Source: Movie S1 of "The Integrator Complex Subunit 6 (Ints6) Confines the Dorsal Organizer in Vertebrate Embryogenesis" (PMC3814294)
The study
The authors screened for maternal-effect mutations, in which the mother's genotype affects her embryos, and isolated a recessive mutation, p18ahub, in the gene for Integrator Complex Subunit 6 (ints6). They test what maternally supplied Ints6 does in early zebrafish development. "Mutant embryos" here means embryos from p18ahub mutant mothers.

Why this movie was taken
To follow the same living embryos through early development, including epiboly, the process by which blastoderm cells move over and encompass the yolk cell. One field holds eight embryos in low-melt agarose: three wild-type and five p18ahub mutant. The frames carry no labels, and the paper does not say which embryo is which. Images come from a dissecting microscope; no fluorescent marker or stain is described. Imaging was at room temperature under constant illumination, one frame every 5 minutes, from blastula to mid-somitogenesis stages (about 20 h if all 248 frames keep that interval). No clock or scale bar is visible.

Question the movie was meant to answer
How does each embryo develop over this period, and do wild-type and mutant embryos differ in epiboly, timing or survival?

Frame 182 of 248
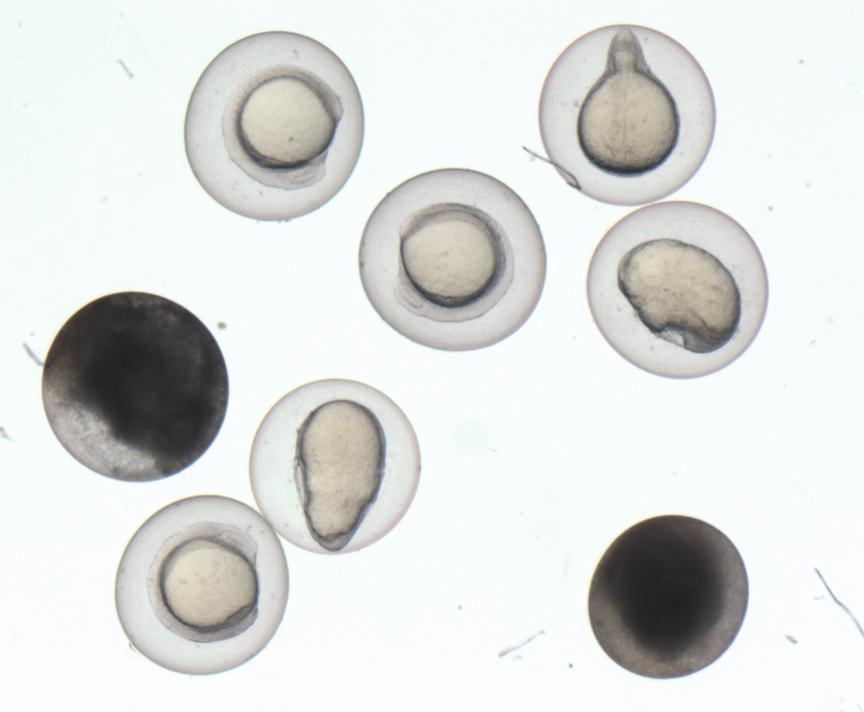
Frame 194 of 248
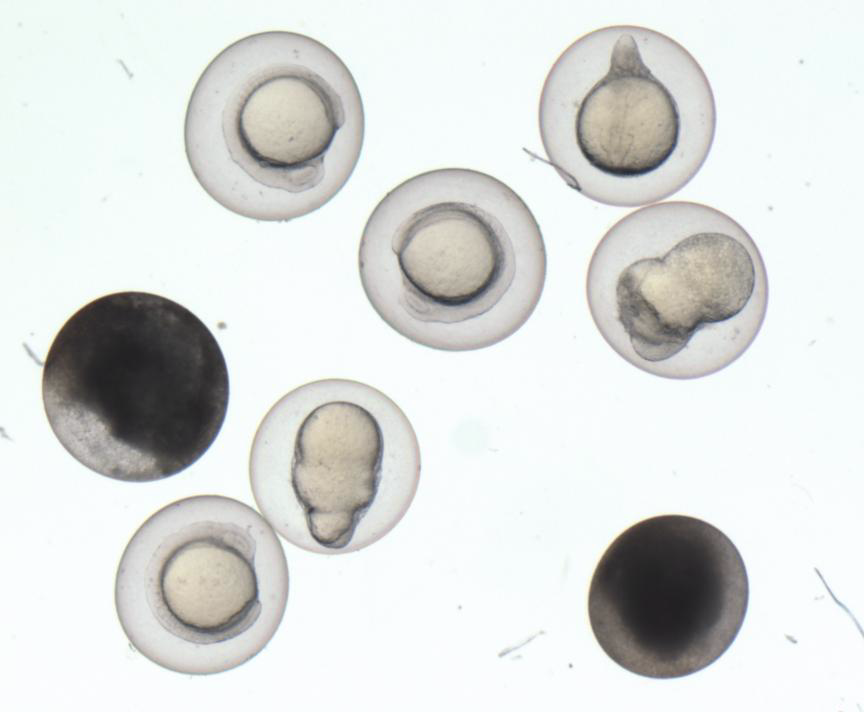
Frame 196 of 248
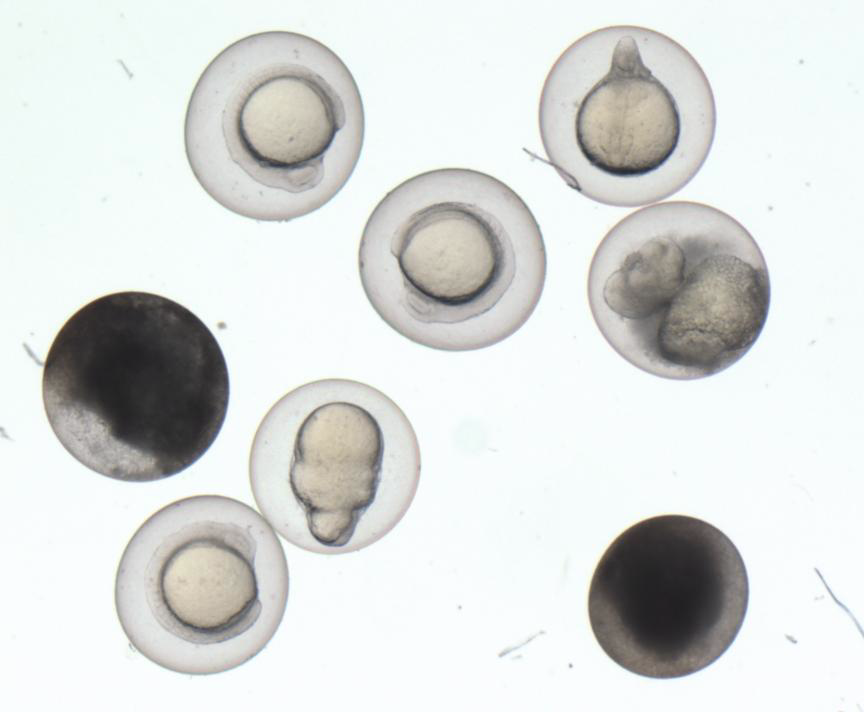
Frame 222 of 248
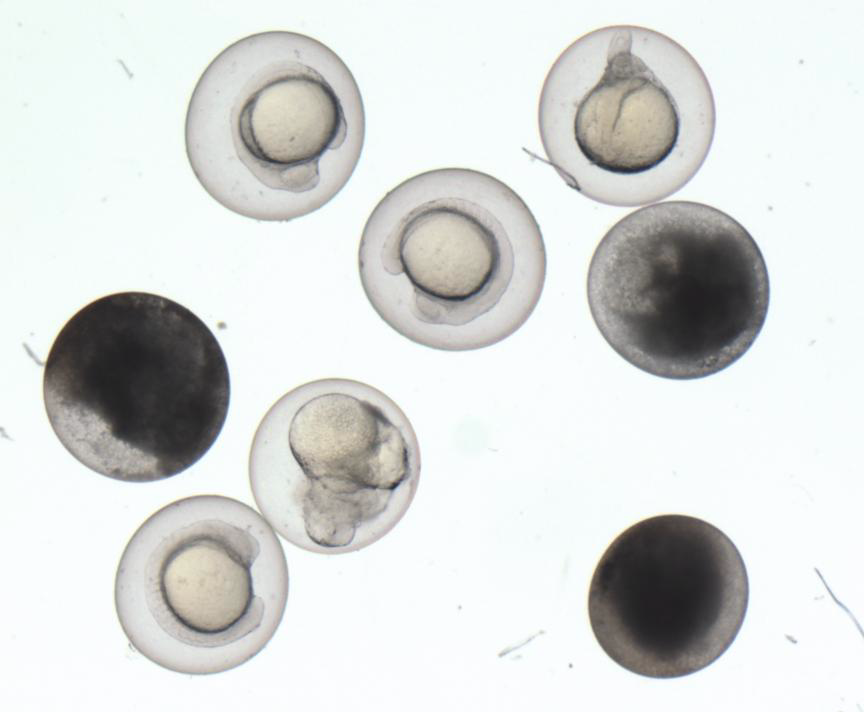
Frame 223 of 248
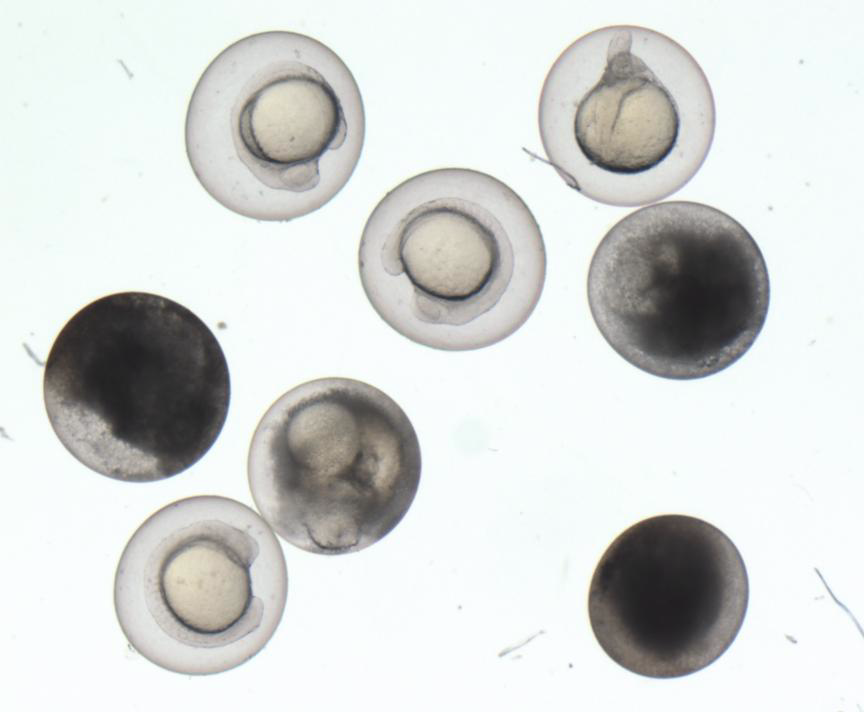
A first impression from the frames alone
Tissue may be retracting off the animal yolk, a reversal of coverage rather than simple pinching. Seen: at about frame 182 a fairly thick rim borders the animal end. By frames 205-219 the globe looks smooth and thinly bordered, and dense, folded tissue lies on the vegetal side of a sharp, cup-like crease. Inference: the crease could be the retreating edge of a tissue sleeve that slides vegetally and leaves yolk covered only by a thin layer. That would explain why the failure occurs in the globe region. In the pear-shaped embryo tissue also piles up at the vegetal pole while the yolk rounds up, so the two may share a process with different outcomes.

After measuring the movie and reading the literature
Tissue thins over yolk before mutant embryo bursts
In one mutant zebrafish embryo the visible rim over the top of the yolk thinned as the body began to pinch, and hours before the yolk burst, but surface marks stayed on the upper yolk, so tissue sliding off it is not shown.

First, what is missing. The sleeve claim needs labelled cell layers, which this movie lacks. Two tests that could be made went against it: surface marks stayed on the globe, and rim width failed to identify bare yolk. The rim measure was not run on the wild-types or the bean-shaped embryo.

One of five mutants in the main movie forms a waist. It nearly completes epiboly, its vegetal end closing at the lower tip by about frame 150-160. It then elongates, acquires a lower step and a higher crease that cuts off an animal globe, and breaks open at frame 222.

The reader was right that the rim over the globe becomes thin, but placed it too late. Apparent width at the animal pole falls from 12.5 px at frame 170 to 7.8 at 182 and about 6.2 from 194, and the flanks follow. The globe shrank slightly meanwhile, so inflation is not the cause. Constriction starts at about the same time: the lower step is visible by 168-174 and a flank gap at the later waist level by 175. Only the sharp cup, continuous at about 204, comes clearly later. A diffuse patch on the globe face lies lower with time and sharpens into this crease, and the bulge below darkens from 0.768 to 0.685 of background while wild-type yolks stay level. These fit redistribution of tissue towards the constriction.

Other measurements do not. Earlier, the same bulge brightened. Bare yolk can read 9-10 px, and this pole read 8.5 px at frame 128. The two bumps moved mainly because the embryo turned, and a dark spot remained above the crease to frame 217. Globe texture did not move steadily vegetally. I infer thinning under a retained covering with ring constriction, at about 45%; pinching plus roll or refraction is a serious rival at 30%. Layer, force and a causal link to bursting are untested.

The pear-shaped sibling thins from 17.1 to 12.6 px and survives the movie, so thinning need not end in bursting. In Movie S2, none of six embryos shows the vegetalward form; five gather tissue animally, one orientation being less certain.

The paper reports hypoblast retraction followed by lysis or a plunge into the animal pole. Yolk constriction and bursting in dorsalized zebrafish is known, and betty boop bursts at mid-epiboly. What is left is pole-first thinning over one animal lobe. Figures 2 and 7 were not opened.

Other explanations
1. Pinching of the yolk only, with the rim change due to roll or lensing: about 30%. For: the axis turns about 12 deg between 162 and 182; pole width fluctuated before; bare yolk can read as wide; constriction begins at the same time as thinning. Against: pole and both flanks stay thin after turning stops at about 178.
2. Whole-sleeve retraction with a free edge, uncovering yolk (first reader): about 15%. For: pole-first thinning; the crease shifts vegetally. Against: landmarks stay on the globe, no free edge is seen, texture flow is not steadily vegetal; 0 of 6 in Movie S2.
3. Stretching by an inflating globe: about 5% for 170-190, because radius falls; it may add after 210, when radius rises.
4. Other: about 5%. Splice, exposure or drift is rejected: background 251-254, WT yolks near steady, no duplicate frames in 165-222.

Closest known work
Nearest: PMC3814294 (opened in passages), same mutant; hypoblast retraction then lysis. Same: late loss of coverage and lysis. Differs: direction animalward, waist not described.
PMC3907431 (passages opened): its introduction says that in severe swirl/bmp2b and somitabun/smad5 zebrafish, expanded anterior somites constrict the yolk and make it burst. Same: constriction and bursting in dorsalized embryos. Differs: no animal rim thinning mentioned. The original papers it cites were not opened.
PMC2652113 (passages opened): betty boop; the margin constricts at 50% epiboly and the yolk bursts. Differs: earlier and at the open margin.
Other search hits were seen as abstracts only. Left as new: pole-first thinning over the animal lobe in 1 embryo, at the start of constriction and before the sharp crease; a vegetal direction of tissue movement is not established.

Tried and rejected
Bump motion looked like vegetal sliding until set against the embryo's turning axis. Absolute rim width as a test for bare yolk failed its control. 'Thinning before any waist' was rejected: the lower step and the flank gap are already there by 168-175. R-B colour was not steady in the globe and is not used. A rising band in the pear kymograph coincides with the forming axis when magnified, not a clear retreating edge. Phase-correlation flow cannot separate tissue from yolk.

